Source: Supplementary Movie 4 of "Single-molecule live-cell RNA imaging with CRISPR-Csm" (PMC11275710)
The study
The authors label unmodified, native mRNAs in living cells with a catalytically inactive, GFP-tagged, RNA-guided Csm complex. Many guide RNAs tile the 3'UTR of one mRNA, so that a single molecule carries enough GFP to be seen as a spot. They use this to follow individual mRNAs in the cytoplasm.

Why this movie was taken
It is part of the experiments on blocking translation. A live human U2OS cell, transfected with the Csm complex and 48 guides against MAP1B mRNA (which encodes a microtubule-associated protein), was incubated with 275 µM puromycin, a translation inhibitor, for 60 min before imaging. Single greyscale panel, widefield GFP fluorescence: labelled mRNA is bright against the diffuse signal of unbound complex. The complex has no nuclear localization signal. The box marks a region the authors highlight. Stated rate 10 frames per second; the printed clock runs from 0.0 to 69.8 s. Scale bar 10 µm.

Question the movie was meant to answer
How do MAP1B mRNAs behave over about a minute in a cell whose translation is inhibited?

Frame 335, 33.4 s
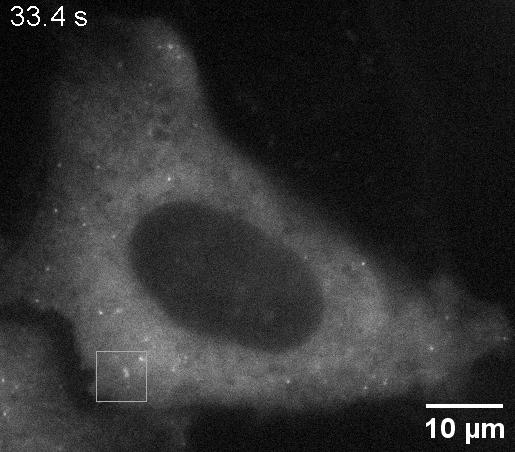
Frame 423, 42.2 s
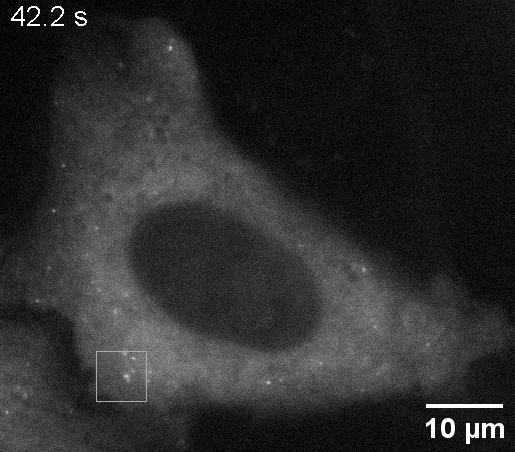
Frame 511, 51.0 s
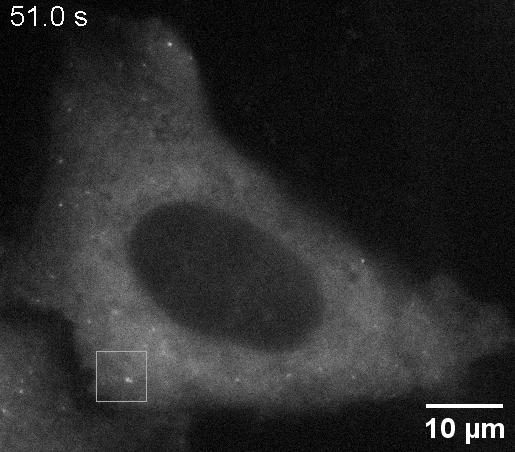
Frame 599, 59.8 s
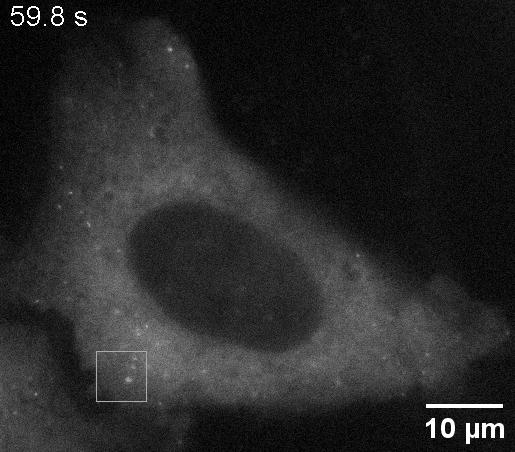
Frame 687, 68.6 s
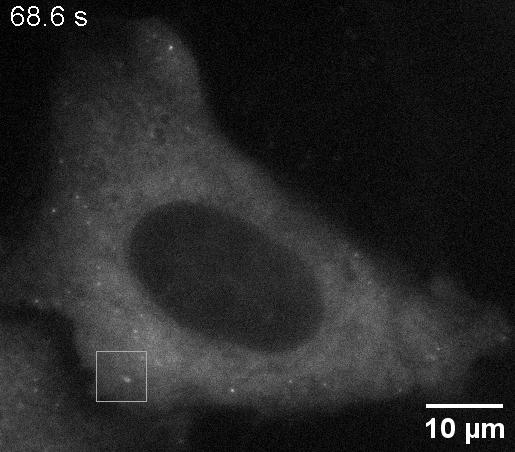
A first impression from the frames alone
Two neighbouring MAP1B mRNAs draw together and stay merged. Seen: two separate puncta about 1.2 µm apart early on close to 0.6-0.7 µm by 33 s and about 0.4-0.5 µm after 50 s. They then persist as one compact cluster whose long axis turns, while other puncta come near without joining. Established: puromycin releases ribosomes, and ribosome-free mRNA can enter condensates or bind other mRNPs. Inference: two translationally silenced transcripts may be condensing or sharing a flexible tether. A lasting pairwise merger is more specific than ordinary confinement. Each molecule's identity is uncertain after about 35 s, and axial overlap is possible.

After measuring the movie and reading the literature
Two RNA spots join; already in the paper
In one cell with translation blocked, two glowing MAP1B RNA spots drift together over about half a minute and then move as one elongated cluster, which is the event the authors boxed, showed and described as fusion into an RNA granule.

The observation is real, once, in one cell. Two MAP1B puncta in the boxed region wander 0.9-1.2 µm apart for nearly 28 s, close to 0.7-0.8 µm by 31-38 s and to 0.41-0.43 µm from 56 s to the end. The field does not drift, and the summed light falls only about 17% relative to background, so neither spot simply left. Their movements are uncorrelated before contact and correlated after it (r = 0.53), more than overlapping fits of independent spots produce (at most 0.14 in 5 simulations).

Complete fusion is not shown. The two-spot fit is clearly better until about 60 s; later it is close to what an isolated spot gives, and my two-lobe criterion also passes 24-82% of control frames. What stands is a turning, elongated cluster that is two-lobed for at least 10-15 s after contact.

The interpretation is partly supported. Independently confined particles never stayed this close for 20 s in simulation and free diffusion did so in 0.4% of runs, but these nulls leave out a shared moving pocket and the authors selected the event because it merged. Depth, P-body identity and the number of mRNAs per spot cannot be tested here. Nor can puromycin's role: a search of all tracks found this one lasting merger among 12 close pairs in this movie, and none among 4 in untreated movie 2 or 7 in puromycin movie 3. In the untreated cell one pair approached to about 0.8 µm for some 10 s and then separated, so temporary approach does not need the drug. A third spot passing at frames 291-331 and a switch of the brighter lobe at 35 s leave identity unsure.

This is the event for which the movie was published. The text says two puncta move randomly, touch and fuse into a single large granule, and Fig. 4h shows the same box from 0 to 70 s. The paper links such granules to P-bodies by DCP1A staining in fixed cells, and the journal version repeats this. The nearest outside result is slow coalescence and rounding of P bodies in Drosophila oocytes. What is left is a quantitative detail: the approach is slow and the product keeps two lobes for a while, so docking or slow coalescence describes it better than rapid, complete fusion. Interest is low.

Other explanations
Co-confinement in one pocket or on one moving organelle, or overlap in depth, without binding: about 28%. For: widefield single plane; correlated motion would also follow from a shared carrier; the cluster shifts a few px at 33-38 s; in the untreated cell 1 pair approached and stayed near 0.8 µm for about 10 s, then parted. Against: closer and longer here (20 s at 0.41-0.5 µm). Identity swap with the passing third spot: about 10%. For: checks. Against: no third lasting spot, light roughly level. Drift, bleaching or fit artefact: under 3%. Flexible tether from the start: unlikely, pooled early r = -0.01, though r is +0.23 in the first 15 s.

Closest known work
PMC11275710 (source, opened): same event, same movie, described as fusion; what is left here is the separation trace and the persistence of two lobes. PMC12700784 (journal version, opened by passages): same statement and figure. PMC8555633 (opened by passages): Drosophila oocyte P bodies coalesce and relax slowly from elongated to round over minutes; same kind of slow coalescence, but large Me31B-labelled bodies. PMC10978804 (opened by passages): P-body docking to stress granules in human cells; different granules, no mRNA tracks. PMC3088712 (opened by passages): native mRNA and stress granules in U2OS with puromycin, colocalisation rather than live merger. PMC10526803 (abstract only): mRNA confinement at granule boundaries.

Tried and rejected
Drift: none. Fit overlap creating correlated motion: rejected. One-spot artefact: rejected to about 60 s, undecided after. Tether from the start: not supported. Merger search over tracks: 12, 4 and 7 pairs came within 1 µm in main, movie 2 and movie 3; track ends beside a lasting survivor were 1, 2 and 1. The main one is the known event (35.6 s, so the search finds it). Both in movie 2 are one pair, seen by eye to separate before one spot leaves. The one in movie 3 had 5 nearby reappearances. Another main pair went from 3.1 to 1.4 µm without contact. First shape run returned nothing. Controls at (128,310) and (117,322) converged on one broad spot and are weak.

